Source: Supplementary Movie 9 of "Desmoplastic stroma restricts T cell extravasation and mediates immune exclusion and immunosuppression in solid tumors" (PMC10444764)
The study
The authors treat mice bearing pancreatic tumours with CAR T cells directed at FAP, a protein on a subset of tumour fibroblasts, or at mesothelin, on the tumour cells, and image the T cells in freshly cut tumour slices.

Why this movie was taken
It belongs to a two-dose experiment. Mice with subcutaneous 4662 tumours received GFP+ FAP-CAR T cells, then tdTomato+ Meso-CAR T cells 4 days later. The caption places this field in tumour stroma at day 1 "post administration of FAP-CAR T cells"; the text counts days from the second dose, so day 1 after Meso-CAR T cells is probably meant. Green: first-dose T cells. Red: Meso-CAR T cells. Magenta: CD90.2 antibody, stromal cells. Cyan/blue: mCerulean tumour cells. Live 500 µm slice, two-photon microscopy; according to the methods, movies are maximum projections of 70–90 µm stacks. Single panel, 11 frames; frame interval not printed. Scale bar 100 µm.

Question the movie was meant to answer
Are second-dose Meso-CAR T cells present in this stromal region, where are they relative to the other labelled cells, and do they move?

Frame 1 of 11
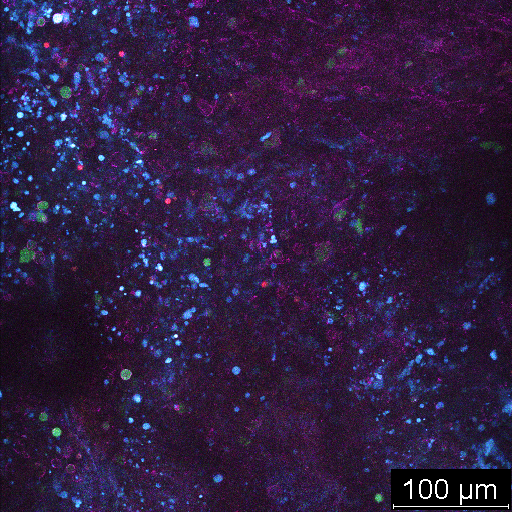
This slice holds a pancreatic tumour's two main compartments, malignant cells carrying mCerulean and a CD90.2-positive stroma, with two waves of engineered T cells between them. FAP-CAR T cells target FAP-expressing fibroblasts, which in many carcinomas help build the matrix that hinders T-cell entry; Meso-CAR T cells, given four days later, must leave vessels, cross that stroma and touch mesothelin on tumour cells to kill. The movie asks whether the second wave has reached this region and crawls through it.

It has, sparsely: about five bright tdTomato+ Meso-CAR T cells, plus a few dimmer candidates, lie singly, mostly among or beside mCerulean-positive material rather than in the fibrous CD90.2-rich area. They are compact and round, only about 5 µm across, so some could be partly captured cells or fragments. GFP+ FAP-CAR T cells are more numerous, larger and widely scattered, in both tumour-rich and stromal areas. Some carry CD90.2 rims; mouse T cells can also express CD90, so this label is not exclusively fibroblastic. The mCerulean signal is largely small, rounded, dispersed pieces rather than cohesive nests, perhaps from dying tumour cells or debris taken up by phagocytes, but one frame cannot show killing or motility.

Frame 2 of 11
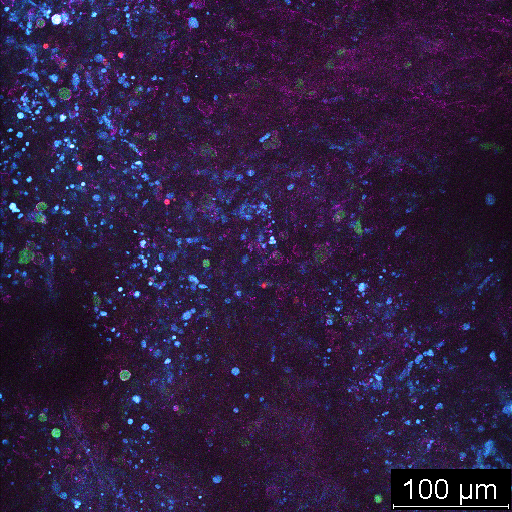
None of the bright tdTomato+ Meso-CAR T cells crawls over this interval. All five stay beside the same mCerulean-positive neighbours, and the roughly 1 µm shift they share with tumour and stromal landmarks is slice drift. They also remain round, with no visible leading edge or trailing uropod, the polarised shape that migrating T cells usually adopt through actin-driven protrusion and rear contraction.

The GFP+ FAP-CAR T cells hold position too, including the rounded ones and the clustered ones near tumour material, so the lack of movement is not confined to the second wave. Arrest on antigen, confinement by matrix or poor viability could each explain this. Stable proximity to mCerulean signal does not establish a killing contact, especially in a projection that stacks cells from different depths. The unprinted frame interval may also simply be too short to reveal slow crawling, so this pair shows no detectable migration rather than permanent arrest.

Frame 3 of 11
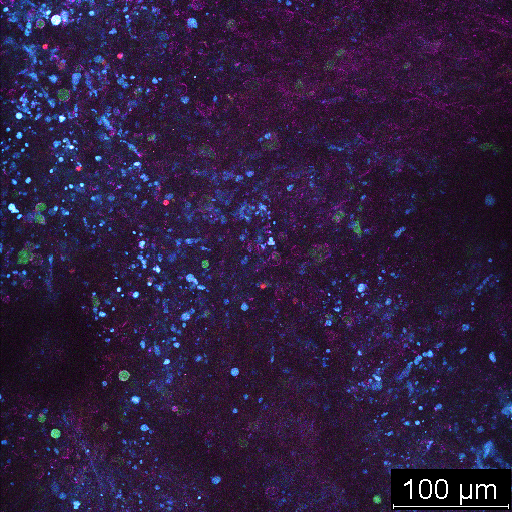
The Meso-CAR T cells stay arrested while some mCerulean-positive bodies around them rearrange. All five bright tdTomato+ cells keep their round outlines and move about 1 µm, in step with the drift of the slice, and the GFP+ FAP-CAR T cells likewise hold their places.

By contrast, a rounded mCerulean body about 24 µm from the mid-field Meso-CAR T cell moves roughly 12 µm past it, without coming closer, and brightens. Its old place is left empty and its nearest neighbour has not moved, so one crawling cell is the simplest reading, although a second body entering the imaged depth could look the same. Beside a GFP+ cell in the mid-field, an mCerulean rod parts into two rounded pieces. These could be motile phagocytes carrying tumour-derived fluorophore, or tumour cells changing shape or depth; neither is evidence of T-cell killing.

If the displacement is real, the interval is long enough to reveal movement and at least some cells in the slice are active. That weakens short sampling and general tissue death as explanations for the T cells' stillness, but does not separate antigen arrest, confinement or loss of T-cell viability.

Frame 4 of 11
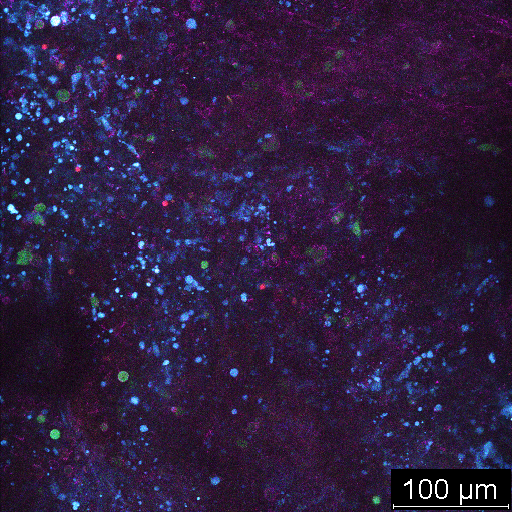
The mCerulean body that moved past the mid-field Meso-CAR T cell in frame 3 now turns and moves again, while both T-cell populations stay arrested. It shifts about 9 µm in nearly the opposite direction, narrowing its distance to the T cell from about 24 to 18 µm, and goes from round to irregular. Its neighbours hold still and the slice drifts less than 1 µm, so two large steps with a reversal and a change of shape fit crawling better than passive displacement. It could be a phagocyte carrying tumour fluorophore or a tumour cell; replacement by an object from another depth is possible but less likely after two such steps.

The five Meso-CAR T cells stay compact and unpolarised, moving only with the slice, and the GFP+ FAP-CAR T cells also hold position. If the crawling is real, tissue here is alive and at least locally passable, so the arrest more likely reflects the T cells' own state or contacts, though matrix could still trap them at other depths.

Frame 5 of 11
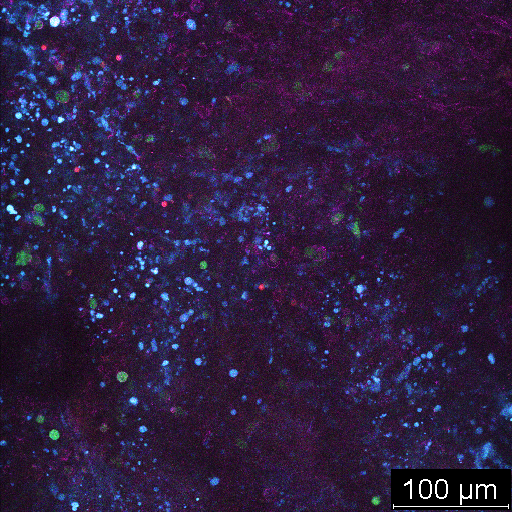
The mCerulean-bearing population keeps rearranging around stationary T cells, which strengthens the case that some of these bodies are live, motile cells. The one near the mid-field Meso-CAR T cell almost pauses, moving only 1–2 µm relative to the slice, so its gap narrows slightly to about 16–17 µm while it dims; a change of depth could contribute. Left of the mid-field, below a GFP+ cell, another body shifts about 7 µm and becomes rounder and brighter, and one emerges beside the CD90.2-rich stroma where only a dim trace was visible before, probably by entering the imaged depth. These could be phagocytes carrying tumour fluorophore or tumour cells.

All five bright Meso-CAR T cells remain round and move only about 1 µm, with the slice. The GFP+ FAP-CAR T cells also show no clear migration. The mCerulean body has not touched the mid-field Meso-CAR T cell, so its movement gives no evidence of recognition or killing.

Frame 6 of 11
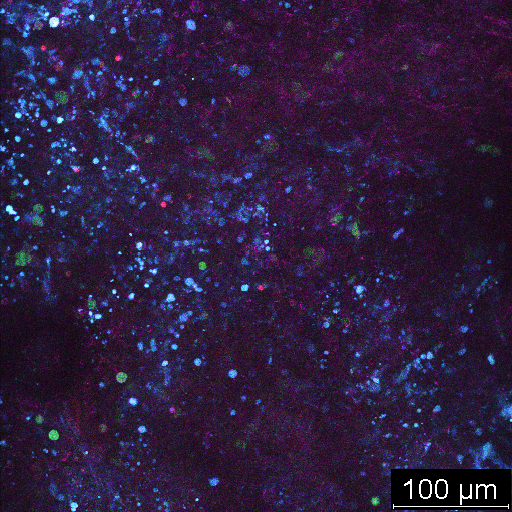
The Meso-CAR T cells remain arrested while mCerulean-bearing bodies keep moving around them. The five bright tdTomato+ cells stay unpolarised and shift only with the slice, and GFP+ FAP-CAR T cells also hold position.

The body near the mid-field Meso-CAR T cell moves another 7 µm or so and brightens, mostly sideways: the gap narrows only to about 14 µm, a path that looks more like wandering than attraction to the T cell. The left mid-field body shifts roughly 5 µm and turns irregular, and on the tumour-rich side an elongated body slides about 4 µm. Repeated shape change with displacement fits crawling phagocytes or motile tumour cells. Beside the CD90.2-rich stroma, a large round body brightens about 10 µm from the one seen in frame 5, which is still there but dimmer; a faint trace already lay at the new site, so a second body entering the imaged depth is likelier than travel.

One Meso-CAR T cell on the tumour-rich side has bright mCerulean signal overlapping its edge. Smaller mCerulean pieces lay against this same cell in frames 1–4, so this is a stronger overlap rather than a first meeting. It could be a contact, uptake of T-cell debris, or overlap in depth; no killing is shown.

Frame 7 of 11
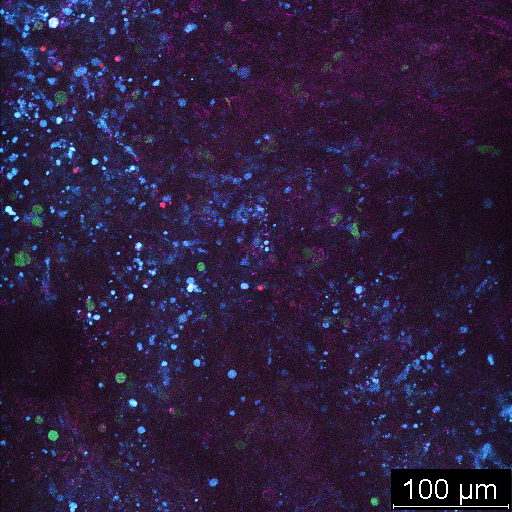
The mCerulean-bearing population keeps reshuffling on its own, and two of its bodies now appear to come together while the T cells stay put. A bright rounded body below the GFP+ cell left of the mid-field leaves its place, and an equally bright body appears against its elongated neighbour, about 20 µm away. If this is one cell, it made the longest step so far, consistent with a motile phagocyte or tumour cell. A dim body remains at the old site, however, so dimming there and brightening at the neighbour could mimic travel. A surer case lies on the tumour-rich side, where the elongated body that slid 4 µm in frame 6 advances about 7 µm further on the same heading: a sustained path of this kind is hard to make by depth change.

The five Meso-CAR T cells still lack polarity and move only with the slice. The one whose edge mCerulean overlapped in frame 6 now looks nearly clear of it. Since mCerulean pieces also lay there in frames 1–4, this T cell is repeatedly near such material without being engulfed, and lasting contact is not shown. The mid-field T cell keeps its roughly 14 µm gap, again arguing against attraction. GFP+ FAP-CAR T cells also show no clear migration.

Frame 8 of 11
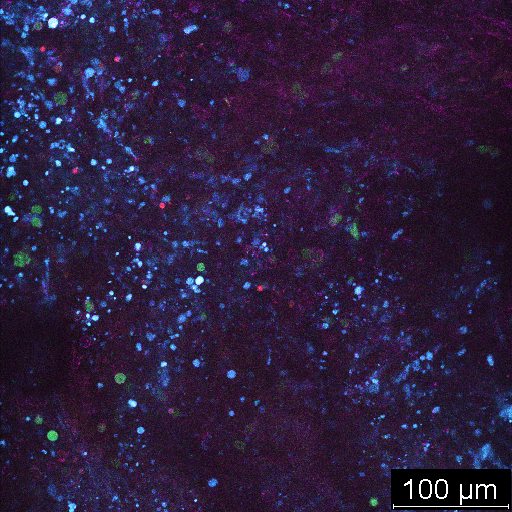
The bright mCerulean body that appeared in the frame 7 grouping moves on, which supports reading it as one motile cell. Below the GFP+ cell left of the mid-field, a compact body of the same brightness stands about 9 µm further along the same general heading, apart from the looser group it had joined and now about 11–12 µm, centre to centre, from the GFP+ FAP-CAR T cell. The frame 7 pairing was therefore a passing encounter or overlap in depth, not uptake. On the tumour-rich side, the elongated body takes another step of about 6 µm and rounds up, as a crawling phagocyte or motile tumour cell might when it stops.

The five Meso-CAR T cells stay round and move under 1 µm, with the slice. The body near the mid-field T cell edges about 2 µm closer and dims, without touching it. The bright GFP+ FAP-CAR T cells also stay put, so any approach here is made by the mCerulean body and not by the T cell. With movement persisting nearby, arrest or poor fitness of the T cells themselves remains more likely than general tissue death, but local trapping is still possible.

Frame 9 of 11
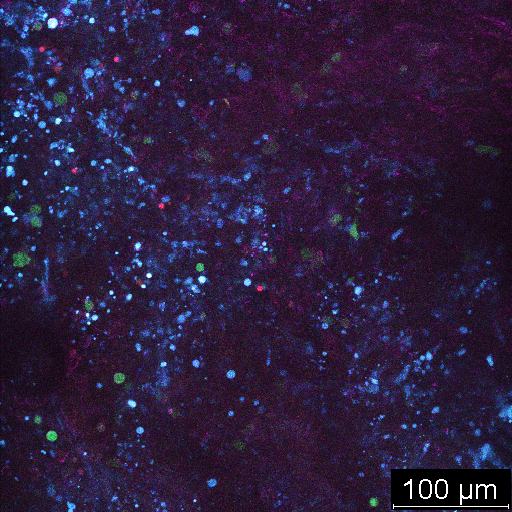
The tdTomato signal gives its first hint of change, though not in the five bright Meso-CAR T cells, which stay compact and move only with the slice. In the tumour-rich area left of the mid-field, a dim, slightly elongated tdTomato-positive object becomes about twice as bright beside bright mCerulean bodies, about 5 µm from a fainter trace seen there before. It could be a Meso-CAR T cell shifting or entering the imaged depth, or tdTomato debris carried by a phagocyte; one interval cannot establish crawling. A second dim tdTomato-positive object is rising among CD90.2 signal at the edge of the dark pocket, where the surrounding signal rises too, so a change of depth is likely there.

The mCerulean population keeps changing. A body next to the elongated object brightens where a dim one already lay, again fitting a change of depth or shape. The bright wanderer below the GFP+ cell slows to about 4 µm and stays close to that cell without clear contact. The body near the mid-field Meso-CAR T cell rounds up, brightens and shifts about 3–4 µm, mostly sideways, leaving a gap of roughly 12 µm. GFP+ FAP-CAR T cells hold position; the one beside the dark pocket is still bordered by mCerulean bodies, as in earlier frames, which may be contact or overlap in depth.

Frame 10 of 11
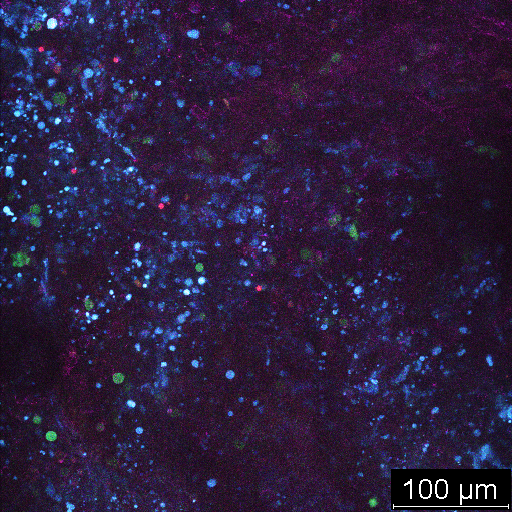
The mCerulean-bearing population keeps moving and changing shape around arrested T cells. Beside the CD90.2-rich stroma, one of two large dim bodies appears to move about 10 µm away from its partner, which shifts only slightly; motile phagocytes or tumour cells would fit, though depth changes could contribute. Below the GFP+ cell left of the mid-field, an irregular cluster now resolves into separate round bodies, so its earlier groupings were transient, while the bright wanderer next to that GFP+ cell now stays put.

Frame 9's hint of tdTomato movement gains little support: the dim elongated object stays bright but shifts no more than about 2 µm beyond drift and keeps its shape. The other dim tdTomato object, at the edge of the dark pocket, brightens again in place together with the CD90.2 signal around it, so a depth change is likelier than arrival.

The five bright Meso-CAR T cells stay compact and move only with the slice, and GFP+ FAP-CAR T cells hold position. The body near the mid-field T cell shrinks and dims about 11 µm from it, without contact, consistent with leaving the imaged depth and not evidence of killing.

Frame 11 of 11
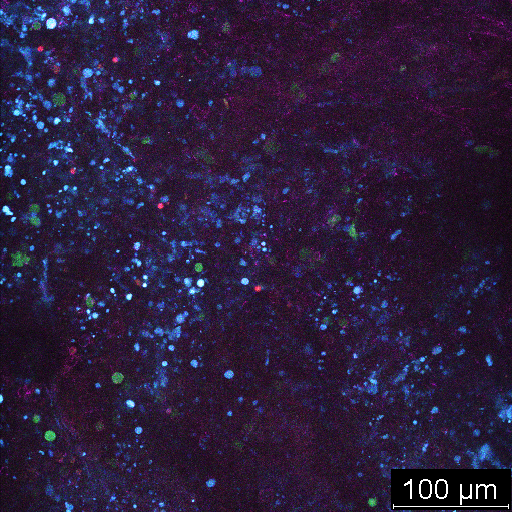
The Meso-CAR T cells end the movie as they began it, present but arrested: the five bright tdTomato+ cells move only with the slice and stay about 5 µm across, the mid-field one no broader than it was in frame 1. GFP+ FAP-CAR T cells also hold position.

The mCerulean body near that T cell brightens and enlarges, staying about 13 µm away. Its dimming in frame 10 was therefore transient, not departure. Below the GFP+ cell left of the mid-field, another body shifts about 6 µm and turns irregular, again consistent with a motile phagocyte or tumour cell, while the bright wanderer remains beside the GFP+ cell.

At the edge of the dark pocket, among CD90.2 signal, the dim, rounded, probably tdTomato-positive object brightens a little more, continuing a rise begun around frame 8. It may be a Meso-CAR T cell within stroma. On the other side of the pocket a dim tdTomato object that was clear in the early frames has almost faded out. Opposite changes around one pocket, while stromal signal beside it rises, suggest the slice is shifting in depth there, rather than T cells arriving and leaving.

Sparse infiltration without detectable crawling is thus the movie's answer; whether antigen, matrix or poor viability causes the arrest remains unresolved.

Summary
Meso-CAR T cells must leave vessels, cross fibroblast-built matrix and touch mesothelin on tumour cells; FAP-CAR T cells given first target some of those fibroblasts. No frame interval is printed, so times are frame numbers.

From frame 1, about five bright tdTomato+ Meso-CAR T cells lie singly among mCerulean-positive material, outside the most fibrous CD90.2 area. GFP+ FAP-CAR T cells are more numerous and widespread. Through frame 11 both populations drift about 7 µm with the slice, and none of the bright cells visibly crawls or clearly polarises.

Some mCerulean-bearing bodies are probably motile. An elongated one on the tumour-rich side takes three steps of about 4, 7 and 6 µm, then rounds up and stops (frames 5–8). A bright one left of the mid-field steps about 7, 5, 20 and 9 µm and halts close to a GFP+ FAP-CAR T cell (frames 4–8), although substitution could mimic the longest step. A third wanders from about 26 to 11–13 µm from the mid-field Meso-CAR T cell (frames 1–11), without touching it. mCerulean pieces lie against another Meso-CAR T cell in frames 1–4 and again, most strongly, in frame 6. No killing is seen.

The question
The movie answers this partly. Second-dose Meso-CAR T cells are present but sparse: about five bright cells in every frame, plus dimmer candidates whose identity is uncertain. The bright ones lie mostly among or beside mCerulean-positive material. One dim tdTomato object doubles in brightness in frame 9 beside mCerulean bodies, and another rises among CD90.2 signal from frame 8; depth change is the likelier cause. Because the stack is projected, proximity does not prove contact.

They show no detectable migration: relative to the slice, the five bright cells end within 0.2–1.7 µm of where they began, while mCerulean bodies cover 7–12 µm or more in single intervals. Without a frame interval, speed cannot be bounded, and the cause of arrest stays open. One field without a control also cannot show whether FAP-CAR T cells helped them enter; in a breast tumour model, FAP-CAR pre-treatment did let Meso-CAR T cells infiltrate (PMC10213512).

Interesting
First, some mCerulean-bearing bodies wander while T cells do not (frames 3–11). They may be phagocytes carrying tumour fluorophore, or motile tumour cells. I am fairly sure some movement is real, because one path is smooth over several frames, but unsure of identity. F4/80, CD11c and tumour markers, with tracking through the full depth stack, would distinguish them.

Second, bright Meso-CAR T cells are round and about 5 µm across, whereas bright GFP+ cells are mostly about 7–10 µm. Bright Meso-CAR T cells in the day 7 field (Movie 10) are equally small, so this is not peculiar to early arrival. They could be resting, shrunken or dying cells, or fragments; the large GFP+ cells could be activated blasts or phagocytes holding GFP. A viability dye, annexin V, CD3 and a macrophage marker would test this.

Third, both T-cell populations are still despite different targets. The bright Meso-CAR T cells of Movie 10 also stay within about 3 µm, so stillness is not limited to this field. This suggests a shared cause such as matrix, suppression, slice conditions or poor fitness, although separate antigen arrests remain possible; in slices of human ovarian tumours, slow stromal T cells still had a median speed of about 4 µm/min (PMC4600956). Confidence is low. Non-targeting T cells in the same slice, calcium reporters and collagenase treatment could separate these.

